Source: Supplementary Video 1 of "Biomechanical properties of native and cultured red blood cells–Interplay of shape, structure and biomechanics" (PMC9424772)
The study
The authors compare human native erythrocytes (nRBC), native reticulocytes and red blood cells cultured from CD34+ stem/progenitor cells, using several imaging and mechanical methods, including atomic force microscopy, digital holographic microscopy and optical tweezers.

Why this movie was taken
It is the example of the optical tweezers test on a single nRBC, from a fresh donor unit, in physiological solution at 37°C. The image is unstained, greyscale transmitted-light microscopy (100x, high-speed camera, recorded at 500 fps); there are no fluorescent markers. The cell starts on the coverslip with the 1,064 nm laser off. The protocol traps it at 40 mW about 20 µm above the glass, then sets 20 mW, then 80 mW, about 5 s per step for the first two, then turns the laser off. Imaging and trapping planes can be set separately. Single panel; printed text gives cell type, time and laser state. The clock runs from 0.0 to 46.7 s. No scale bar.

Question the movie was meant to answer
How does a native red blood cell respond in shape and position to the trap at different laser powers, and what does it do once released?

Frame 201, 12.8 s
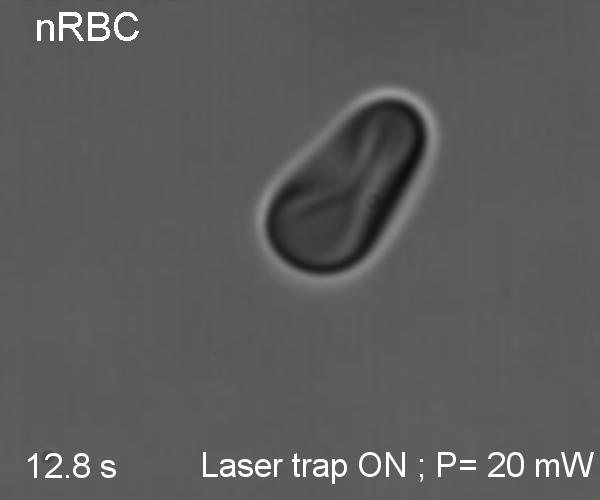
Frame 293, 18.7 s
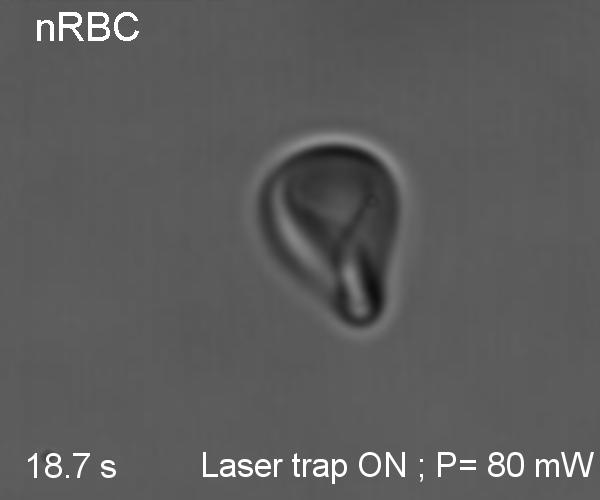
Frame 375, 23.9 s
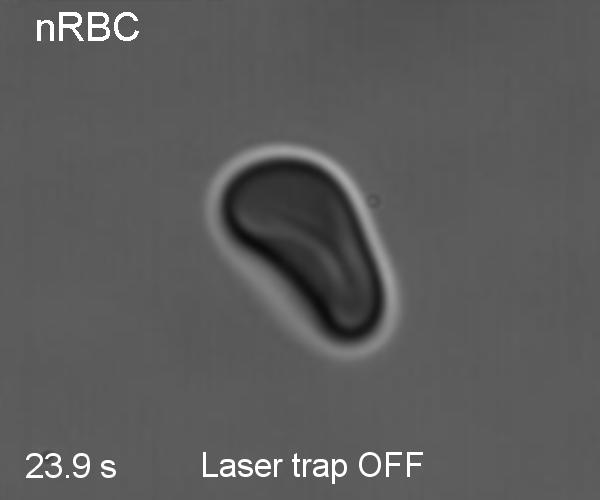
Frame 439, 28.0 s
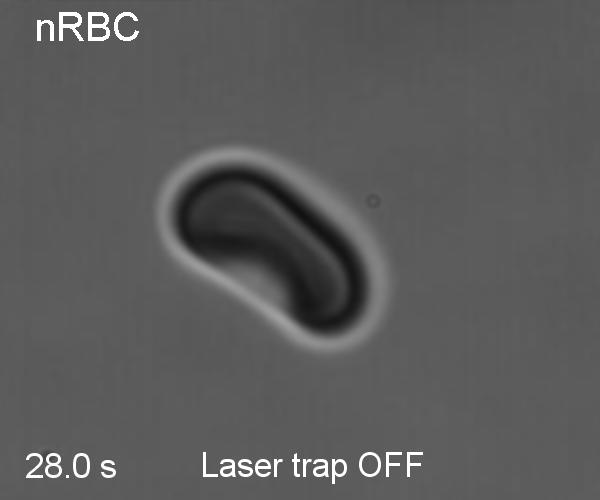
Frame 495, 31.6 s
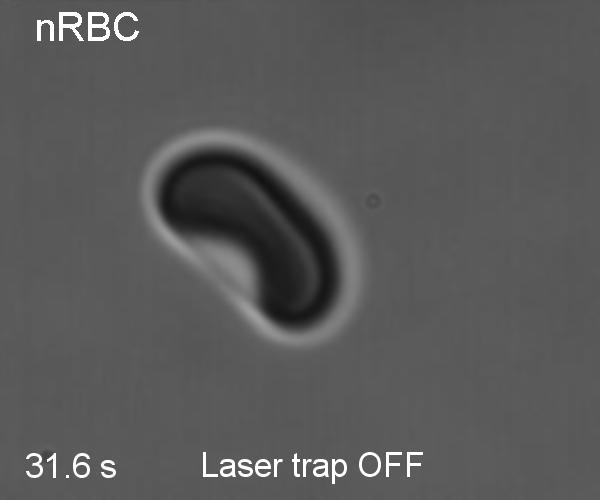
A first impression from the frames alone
The tight 80 mW fold opens about 1.6 s before the laser-off label appears. Seen in frames: the creases are stable until about 21.4 s, dissolve from about 21.6 s, and leave a smoother body by 22.7 s, while the text still says 80 mW. The label changes only near 23.2 s, with no abrupt response then. The printed 80 mW period lasts about 6.3 s, but from the power step to unfolding is about 4.7 s, close to the nominal 5 s used for the earlier steps. Inference: a late label is a simple explanation and would move the start of recovery back by about 1.6 s. Escape from the focus is also possible. Yielding of the cell under constant load would be more interesting biologically, but fits less well with its displacement and free-cell level of jitter. Any recovery time counted from the label would be biased.

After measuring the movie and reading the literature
Cell released before the "laser off" caption
In one movie of one folded red blood cell held by a strong laser, the cell starts to open and drift about 1.7 seconds before the caption says the laser is off, and a small dimming of the background at that same frame suggests, without proving, that the caption is late rather than that the cell gave way.

The deciding test, a record of laser power, does not exist here, and the evidence is one release of one cell in one movie. What follows about cause is inference.

A red blood cell in a strong single-beam trap folds; without the beam it loosens, drifts and slowly returns to a disc. Here loosening begins before the caption says so. The 80 mW fold is settled to 21.5 s (shape correlation 0.99), starts to open at frame 339 (21.62 s) and has lost most creases by 22.9 s, while the caption still reads 80 mW. OFF appears at 23.29 s, 1.67 s later. Shape runs smoothly through the label. The observation is confirmed.

Is the caption late, or did the cell give way? Drift starts with the opening: all 12 trapped windows move at 6.9 px/s or less, whereas this interval gives 22.1. The 80 mW label to opening takes 4.73 s, near the 5.12 s 20 mW step; the labelled step would be 6.40 s. The far background brightens by about 0.5 grey level at frame 267, as power rises, and dims equally at frame 339, in 5 of 5 patches, with no such step at the OFF label. Capture, and a brief reversible loss of the fold during the hold, give no step. I infer that the beam was cut or strongly reduced at 21.6 s.

Several measurements go the other way. Only 1 of 4 labelled power changes gives a clear background step: turning on 40 mW gives none, 40-to-20 is marginal. One of the three largest background steps, at 29.17 s, has no labelled cause. Downward drift stops close to the OFF label, which would suit an intermediate power or escape. The background cannot tell zero from 20 mW, and the two steps share no spatial pattern. I therefore put a late caption at about 82%, and escape, an intermediate step or yielding at about 17% together.

The paper does not mention this. It times recovery from laser-off, gives 9.8 s for native cells and no 80 mW duration. Figure 4 skips the interval and the supplement holds only a legend. The nearest opened paper, PMC7998599, reports folding and recovery in 5-7 s after release, so only the timing mismatch is left. Recovery read from this caption would start about 1.7 s late if the reading is right; nothing shows that the published times were measured this way. Most likely an annotation artefact.

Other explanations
(1) Power lowered at 21.6 s and fully off near 23.3 s (unlabelled intermediate step): about 0.06. For: the background after 21.6 s matches the 20 mW level as well as the off level (90.43 versus 90.45 and 90.48), and downward drift stops near the label. Against: speed 22.1 px/s versus at most 6.9 in all 12 trapped windows, including 20 mW. (2) Escape from the focus with the beam still at 80 mW, for example after a lens, stage or focus change: about 0.07. For: drift, gradual sharpening that suggests axial motion, drift ending near the label, and the unexplained 29.17 s step, which shows that non-laser changes can shift the background. Against: the 339 step reverses the 80 mW step in size and timing, and none occurs at the label. (3) Yielding or spontaneous unfolding inside the trap under constant 80 mW: about 0.04. For: the shape also fluctuates reversibly during the hold (frames 323-329). Against: drift outside the trapped range and the coincident background step. (4) Segmentation, duplicate-frame or splice artefact: about 0.01. Opening is visible by eye; the smallest frame difference is 0.85, so no kept frame is duplicated.

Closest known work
Nearest opened besides the source: PMC7998599 (targeted passages), the same group's method; nRBCs fold in 0.5-1 s about 20 um above the glass and recover in about 5-7 s after release. Same: folding, and recovery on switching the laser off. Differs: fixed then oscillating trap; no early opening or caption mismatch in the passages read. Source PMC9424772 (opened): same protocol, mismatch not mentioned. PMC9867239 and PMC13671685 (search abstracts only, not opened): models of red cell trapping; the second finds axial confinement weaker, relevant to escape. Left as new: only the caption-timing mismatch in this one movie; unfolding on release is already known.

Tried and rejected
Background as a linear power meter: failed (1 of 4 labelled power changes gives a clear step). Spatial fingerprint of stray light: failed; after smoothing, the far-background correlation between the two steps is -0.41 and both are diffuse. Single-frame brightness drop as evidence: rejected, as four other single drops are larger. Jitter alone: too few windows in the disputed interval. Solidity and tip-brightness traces: unstable segmentation. My earlier statement that no motion changes at the OFF label: withdrawn, since downward drift stops there. Bias in the published recovery times: not computable, since nothing shows they were read from this captioned file.

